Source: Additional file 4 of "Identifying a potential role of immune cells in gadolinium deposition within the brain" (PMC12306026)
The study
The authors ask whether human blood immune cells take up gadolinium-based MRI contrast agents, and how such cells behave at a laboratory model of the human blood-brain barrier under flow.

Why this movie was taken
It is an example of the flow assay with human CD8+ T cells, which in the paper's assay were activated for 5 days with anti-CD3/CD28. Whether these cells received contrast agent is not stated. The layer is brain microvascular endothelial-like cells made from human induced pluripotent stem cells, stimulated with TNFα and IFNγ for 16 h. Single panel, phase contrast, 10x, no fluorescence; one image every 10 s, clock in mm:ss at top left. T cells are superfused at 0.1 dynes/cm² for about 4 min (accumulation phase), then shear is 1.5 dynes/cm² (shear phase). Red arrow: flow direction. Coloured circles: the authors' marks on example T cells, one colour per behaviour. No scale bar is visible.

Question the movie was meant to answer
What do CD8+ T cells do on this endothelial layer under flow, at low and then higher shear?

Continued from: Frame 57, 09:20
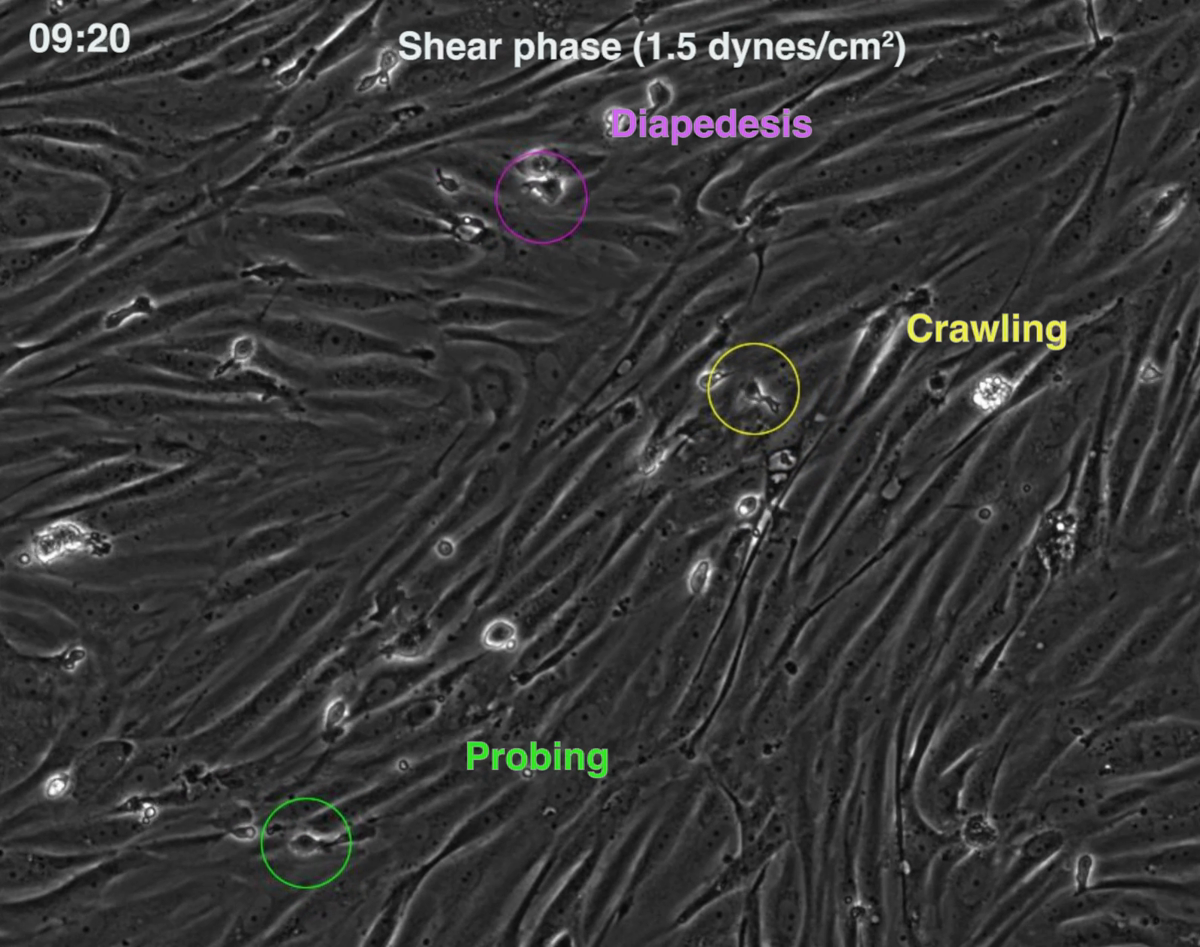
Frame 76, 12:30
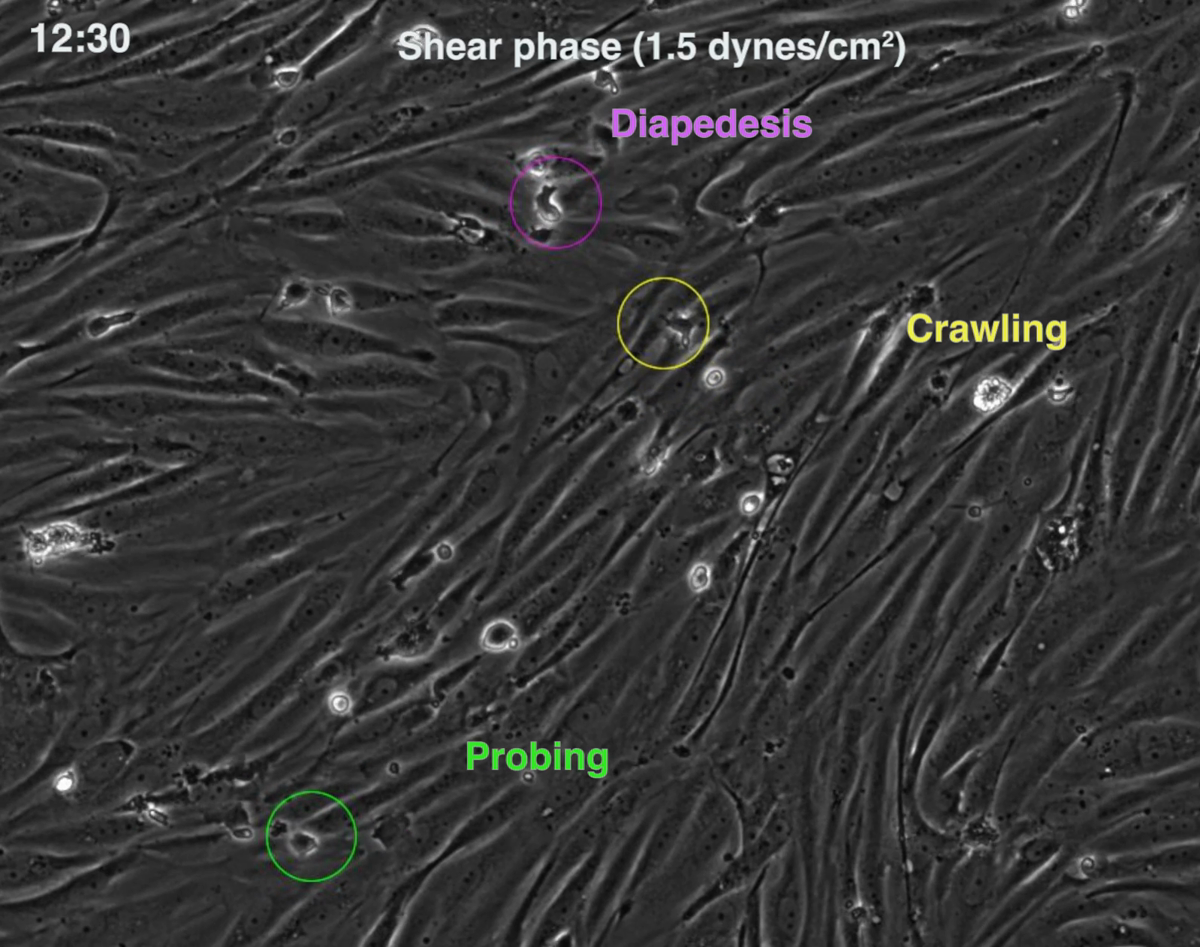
The surviving CD8+ T cells keep patrolling, and their changing contrast separates brief darkening from more lasting change. The dark, spread cell left of the "diapedesis" group regains a bright rim by about 10:40 and moves on, so it had probably flattened on top, although a partial entry followed by withdrawal is possible. The unmarked cell farther left instead loses its last bright part by about 10:10 and remains dark and rimless afterward, which fits completed passage.

The "crawling" cell becomes dark, meets a round neighbour at about 09:50, continues past it by 12:00 and broadens with several projections by 12:30, while the neighbour stays put. This fits actin-driven steering rather than drag. The cell returning from the right edge also continues inward.

The "diapedesis" cell does not progress steadily. It regains a bright rim and elongates away from the endothelial body by 10:30 to 11:10, then becomes a dark, lobed body with one bright edge, so it was still at least partly on top. A small dark T cell migrates up to it by 11:00 and reaches its lower side by 12:30, so some apparent lobes belong to this second cell.

Beside the "probing" cell, a dark, rimless body is drawn out on a thin neck by 10:00, separates at about 10:50 and moves away, probably a second T cell. The circled cell reshapes locally and stays. The endothelium stays continuous.

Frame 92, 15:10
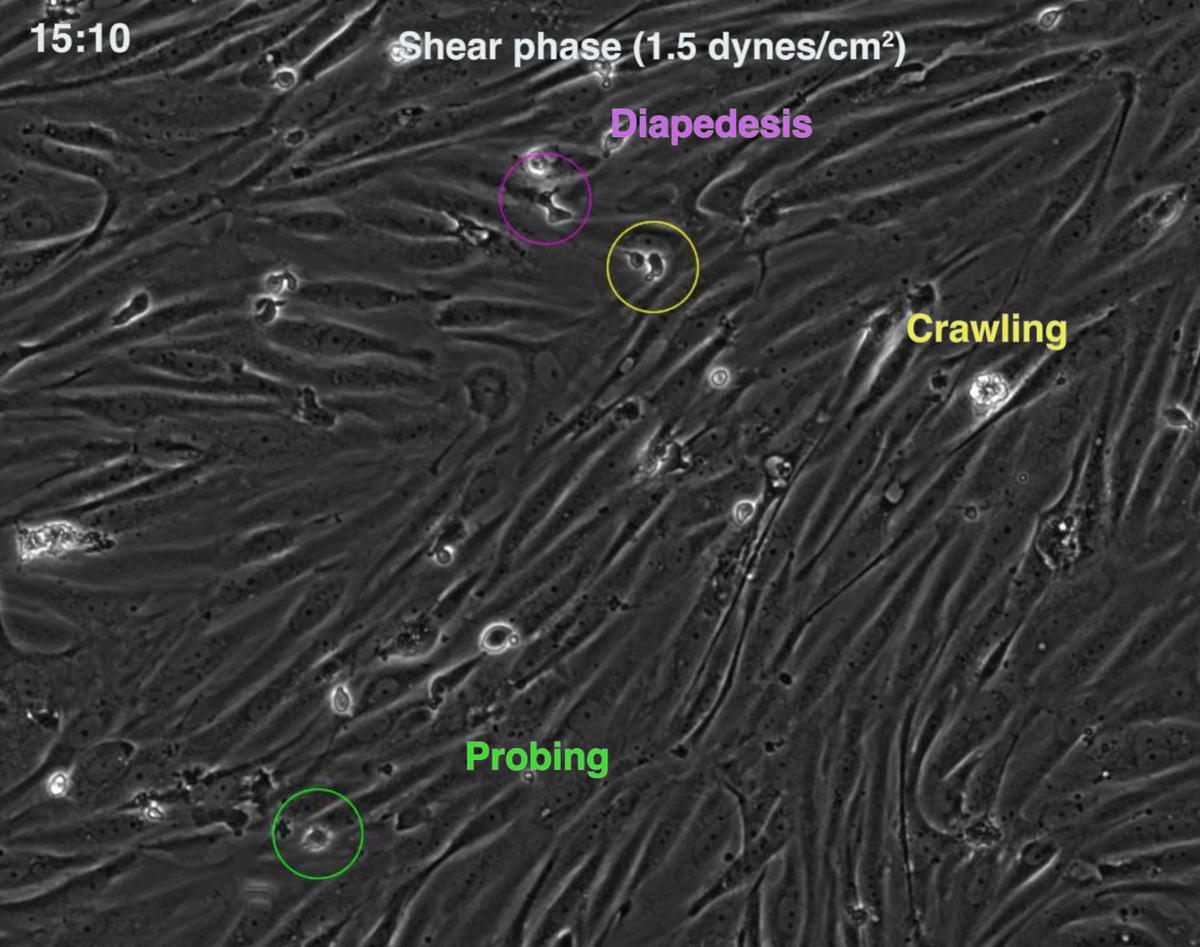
The CD8+ T cells alternate between flat, dark states and raised, bright-rimmed ones as they crawl, but the "diapedesis" cell now begins a different, one-way change. It takes a dumbbell form by 13:50, with a dark lobe joined by a narrow neck to a bright-ringed one. From about 14:30 a dark, rimless area spreads beyond the dark lobe, and by 15:10 the bright lobe has flattened and lost roughly 40% of its bright area. This fits a cell squeezing through a narrow opening, its front spreading beneath the endothelium while its rear is still above.

The "crawling" cell advances upslope, is a dark body with little rim until about 14:00, then regains its bright edge by 14:20. It probably flattened and re-rounded on top, though brief entry and withdrawal is possible. The small dark cell that had joined the "diapedesis" cell leaves it by 13:20 and reaches the crawler by 15:10, so the two lobes there are two cells.

Below the central clump, a held bright T cell shrinks in place from about 13:20 to a small dark remnant by 14:30, beside dark, rimless material. Shrinking in place makes crossing more likely than detachment, although another dark cell lies there already. On the left, the cell that had gone dark by 10:10 is still rimless and moving. The "probing" cell rounds up in place.

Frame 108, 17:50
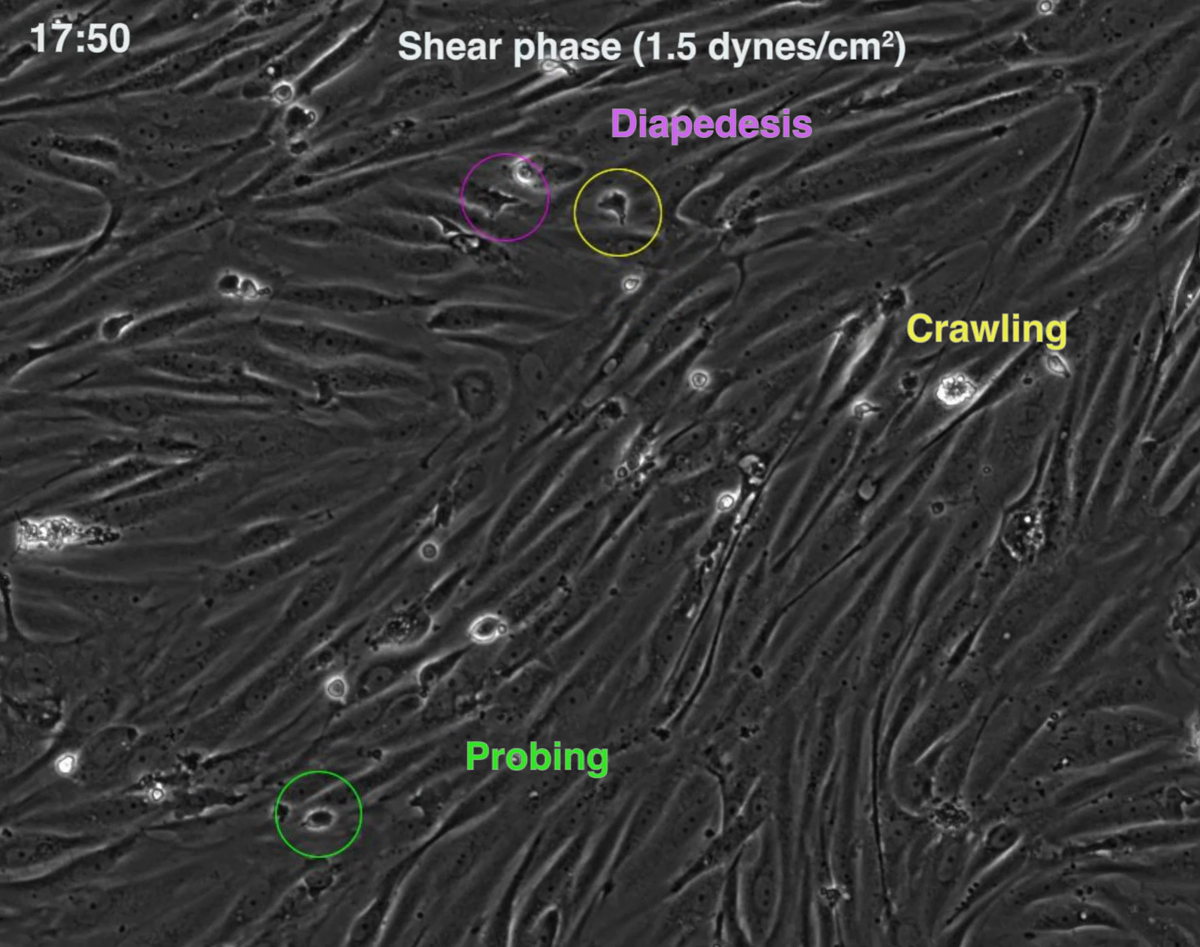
The "diapedesis" cell now completes what looks like passage beneath the endothelium. Its remaining bright lobe shrinks step by step, to about a third of its 13:50 area by 15:50 and about a tenth by 16:30, while a dark, thin, rimless body spreads in the opposite direction from the same point. From 16:30 only the dark form remains. A bright rear draining into a growing dark front over about two minutes is what crossing should look like in phase contrast, and a neighbouring round T cell stays bright throughout, so focus does not explain it. The route, between or through endothelial cells, cannot be seen. The bright-ringed body beside it is a rounded endothelial body present since the start, not part of the T cell.

At 15:40 the circled crawler and its small companion form one bright-edged body. By 16:30 a dark, spread front leads upslope, joined by a narrow neck to a bright knob. The neck thins at 17:00, and by 17:20 a round, bright cell lies apart behind it. This fits two cells disengaging, the crawler's tail being stretched by lingering adhesion, although shedding of a tail fragment cannot be excluded. The circled cell stays dark and nearly rimless.

Elsewhere a T cell emerges beside the large granular body and crawls away, and another advances steadily inward from the right edge. The "probing" cell flattens and re-rounds in place.

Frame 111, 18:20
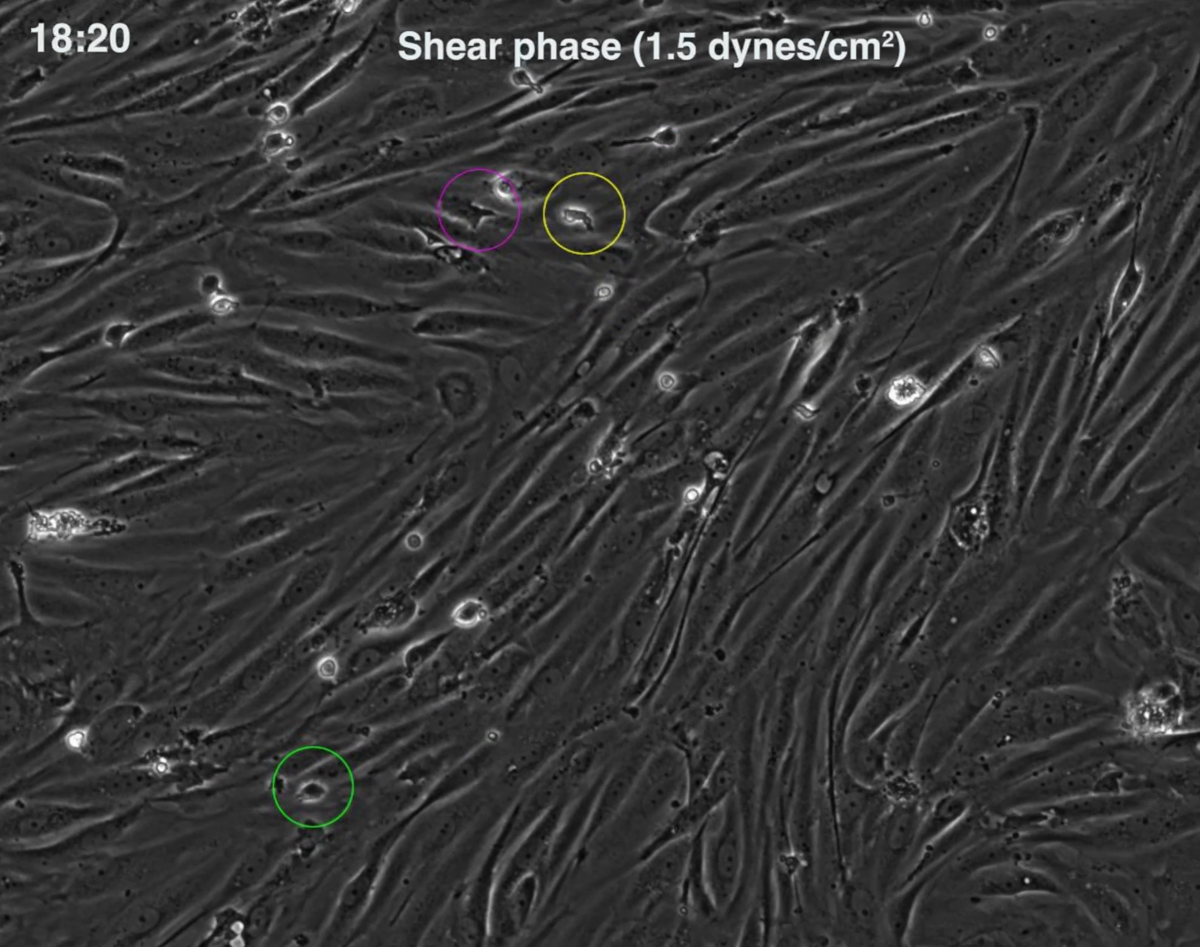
The circled crawler has cycled back from a flat to a raised state, so it was probably on top of the endothelium at 17:50 rather than partly beneath it. Its dark body regains a bright rim by 18:00 and becomes a short, bright-edged body by 18:20, shifting only slightly toward the "diapedesis" cell. This probably reflects contraction and reshaping of actin between crawling steps, though brief entry and withdrawal remain possible.

The "diapedesis" cell contrasts with it. It stays dark, pointed and rimless, with little net travel, and has not regained a bright edge since its bright part disappeared at about 16:30. Persistent darkness after a stepwise loss of the bright part supports a position beneath the layer, whereas the crawler's darkening reverses.

On the right, the T cell beyond the bright granular body advances toward it, while another moves away on its far side; both steps remain after allowing for the image zooming out. The "probing" cell holds its site, and no mass detachment is visible, so adhesion still resists shear.

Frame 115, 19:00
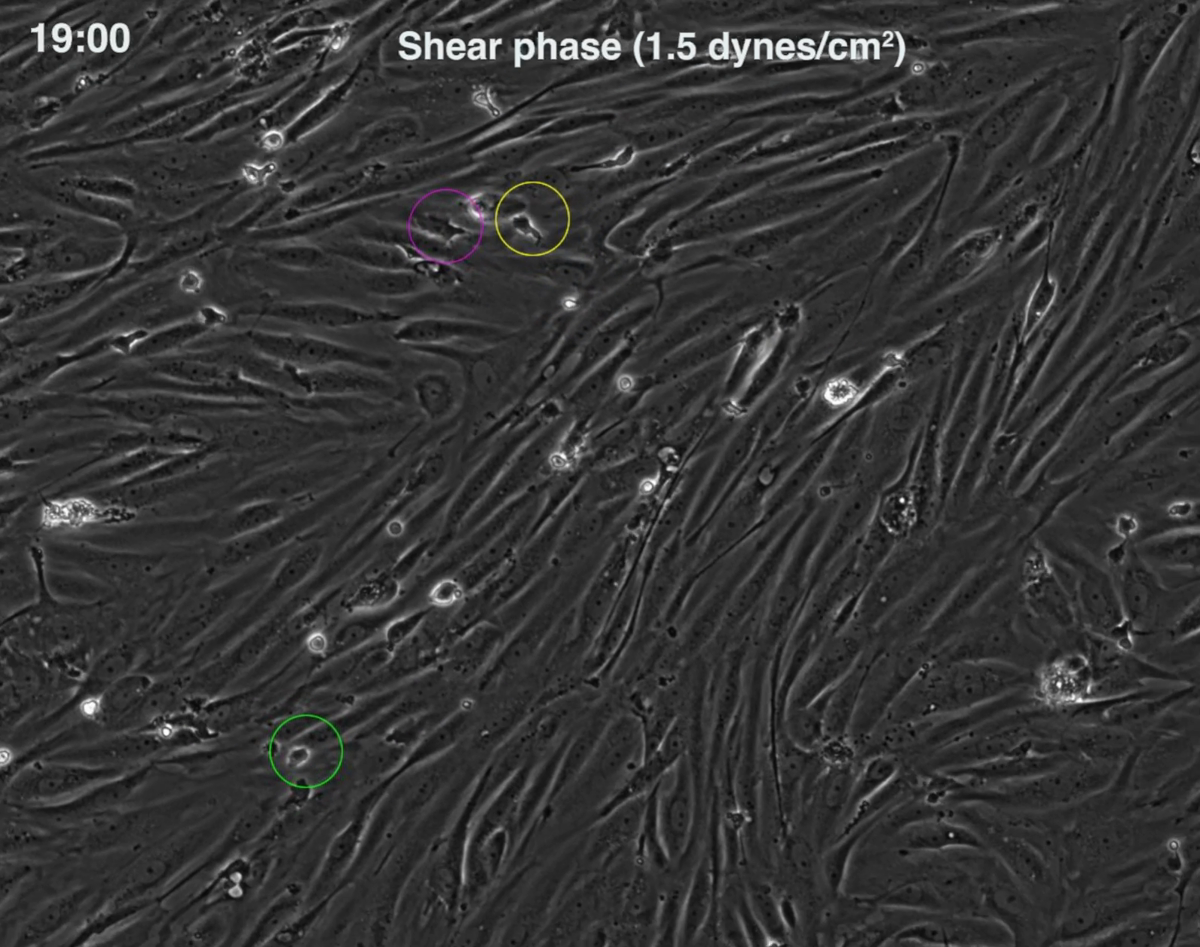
The CD8+ T cells keep reshaping and crawling under shear, and the circled crawler is closing on the rounded endothelial body beside the "diapedesis" cell. It changes from a short, bright-edged body into a darker, tapered one and gains roughly a cell length on that body. This fits a new spreading phase after contraction, probably actin-driven extension with integrin bonds renewed beneath the cell; its darkening need not mean entry.

The "diapedesis" cell stays dark, pointed and nearly rimless and shifts only slightly, still consistent with a T cell beneath the endothelium.

On the right, one T cell advances steadily toward the bright granular body while another moves farther away on its far side. In the upper left, two touching cells separate: one moves off and becomes round and bright-rimmed as the other darkens, so neighbours change state independently.

The "probing" cell and several round cells hold their sites. T cells appearing at the right edge are revealed by the widening view, not newly arrested.

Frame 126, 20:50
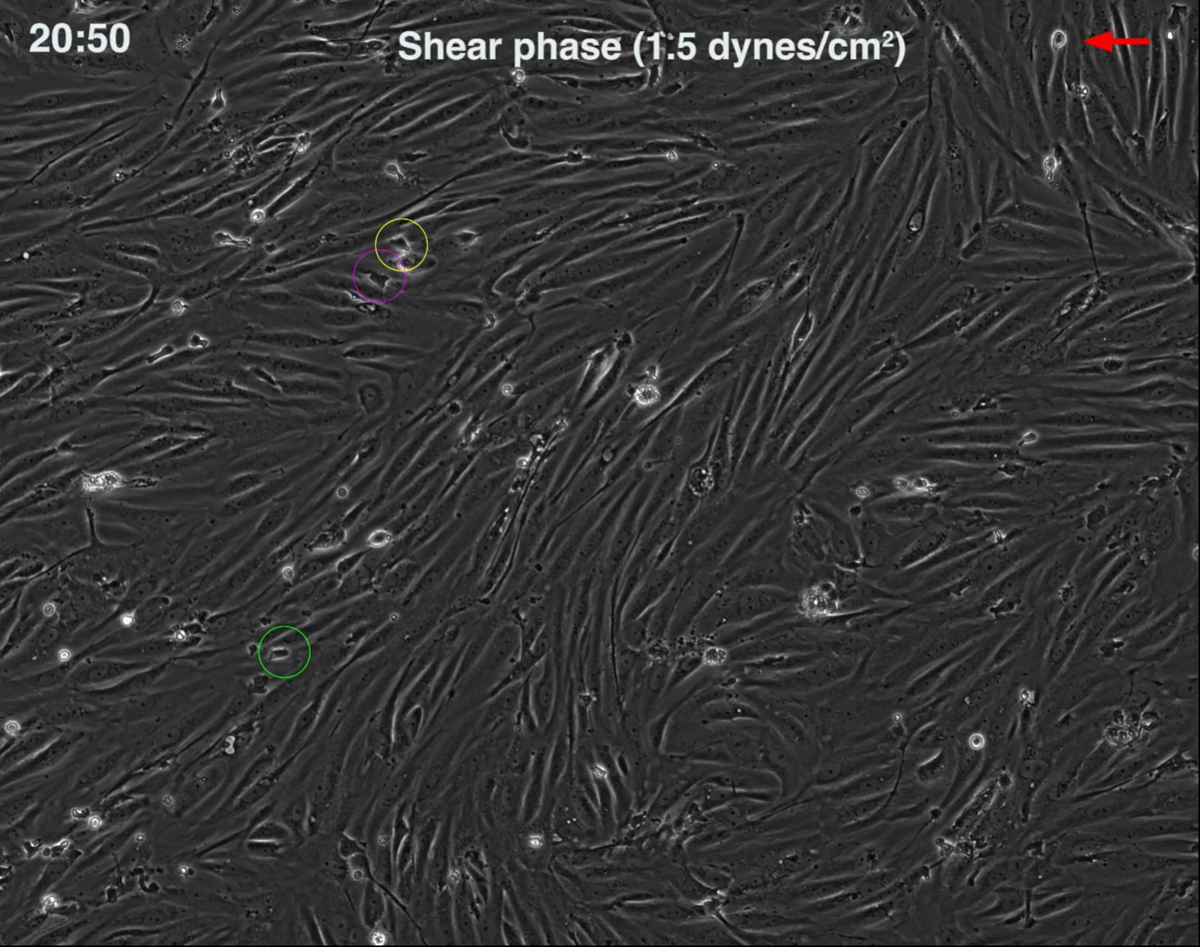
The crawling CD8+ T cell climbs onto and over the rounded endothelial body beside the "diapedesis" cell. It closes on this body by 19:40, overlies it from about 20:00 and lies along its upper side by 20:50. The body has been in the same place since before T cells arrived, so its stillness says nothing about drag. This leg starts with the flow, so drag may help, but the crawler then turns across the flow and keeps changing shape, which favours active, actin-driven migration. Another T cell makes a smaller move toward the group.

The "diapedesis" cell stays dark and spreads with short processes near its site, without regaining a bright rim, so it probably remains beneath the endothelium; the widening view leaves less detail.

On the right, the T cell approaching the bright granular body meets it by about 19:40 and stays in contact, reshaping. Farther right, two T cells draw together. The "probing" cell changes from a ring to a short bar in place, so reshaping still does not commit it to travel.

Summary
A cytokine-stimulated endothelial layer captures CD8+ T cells from flow, and shear removes those with weak attachments. T cells arrived from about 00:50. At first most contacts were brief, but single cells held from 01:10 and one was flattened by 01:40. The held share of newly arrived cells rose from about one in seven at 01:50 to about two in three at 04:50, as loose cells left and arrests lasted. One early arrival crawled upstream from about 03:20, while shear was still labelled low. Known biology suggests LFA-1/ICAM-1 and VLA-4/VCAM-1 bonds; on inflamed human barrier models, blocking CD4+ T cell arrest took inhibition of both integrin families [PMC10204262]. Neither pair was labelled here.

The shear label changed at 04:00, yet most bright, round cells left only at 05:00–05:10, so full shear probably arrived late. Many survivors had already spread, which adds bonds and lowers drag. From then on, T cells crawled, reshaped in place, stayed round or went dark step by step, with no further mass detachment.

The circled crawler alternated between flat and raised states, parted from a companion by 17:20, passed over a rounded endothelial body at about 20:00 and had moved well away by 25:00. The endothelium stayed continuous, and its swirls look much the same at 25:00 as at 00:00.

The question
The movie answers much of this. At low shear, CD8+ T cells arrive, touch, release, increasingly arrest and spread, and at least one crawls. Higher shear removes loosely held cells (05:00–05:10), while spread cells resist. Crawling is clear: the circled cell travels about 18 cell diameters net between 06:40 and 20:50, across and with the flow, and others move against it. Probing is also well supported, since the circled cell reshapes at one site to the end.

Diapedesis is likely but not proved. The circled cell's bright lobe shrinks to about a tenth of its area between 13:50 and 16:30 while a dark, rimless body grows from the same point, and the cell then stays dark to 25:00. An unmarked cell on the left does the same at about 06:50–10:10 and stays dark. In the same type of assay, dark T cells are those beneath the endothelium [PMC3560242]. Without a junction or membrane label, depth and route are inferred. Rolling cannot be resolved at 10 s intervals. One movie gives no population rates, and any contrast agent effect cannot be judged.

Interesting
First, darkening comes in two forms. The crawler darkens and regains a bright rim (14:00–14:20 and 17:50–18:20), whereas the circled "diapedesis" cell loses its bright part stepwise and never regains it. I am confident of the difference; that the first is flattening on top and the second passage is probable. Fast confocal z-stacks with labelled T cell membrane and endothelial junctions would test it.

Second, T cells meet and part: a small dark cell leaves the "diapedesis" cell by 13:20 and joins the crawler by 15:10, and a dark cell leaves the "probing" cell at about 10:50. Shared permissive sites, T cell signalling or chance could explain this. Confidence in any attraction is low. Tracks should be compared with randomized paths, with and without chemokine-receptor or LFA-1 blockade.

Third, T cells visit rounded or granular, possibly damaged endothelial bodies: briefly at 03:10, by crawling at about 19:40, and when the crawler passes over one at about 20:00. The "diapedesis" cell also lay against that last body before crossing. Damage might provide adhesive or attractive cues, or simply obstruct cells. Confidence is low to moderate. Death markers, ICAM-1 staining and local laser injury, with contact counts against matched sites, would test this.

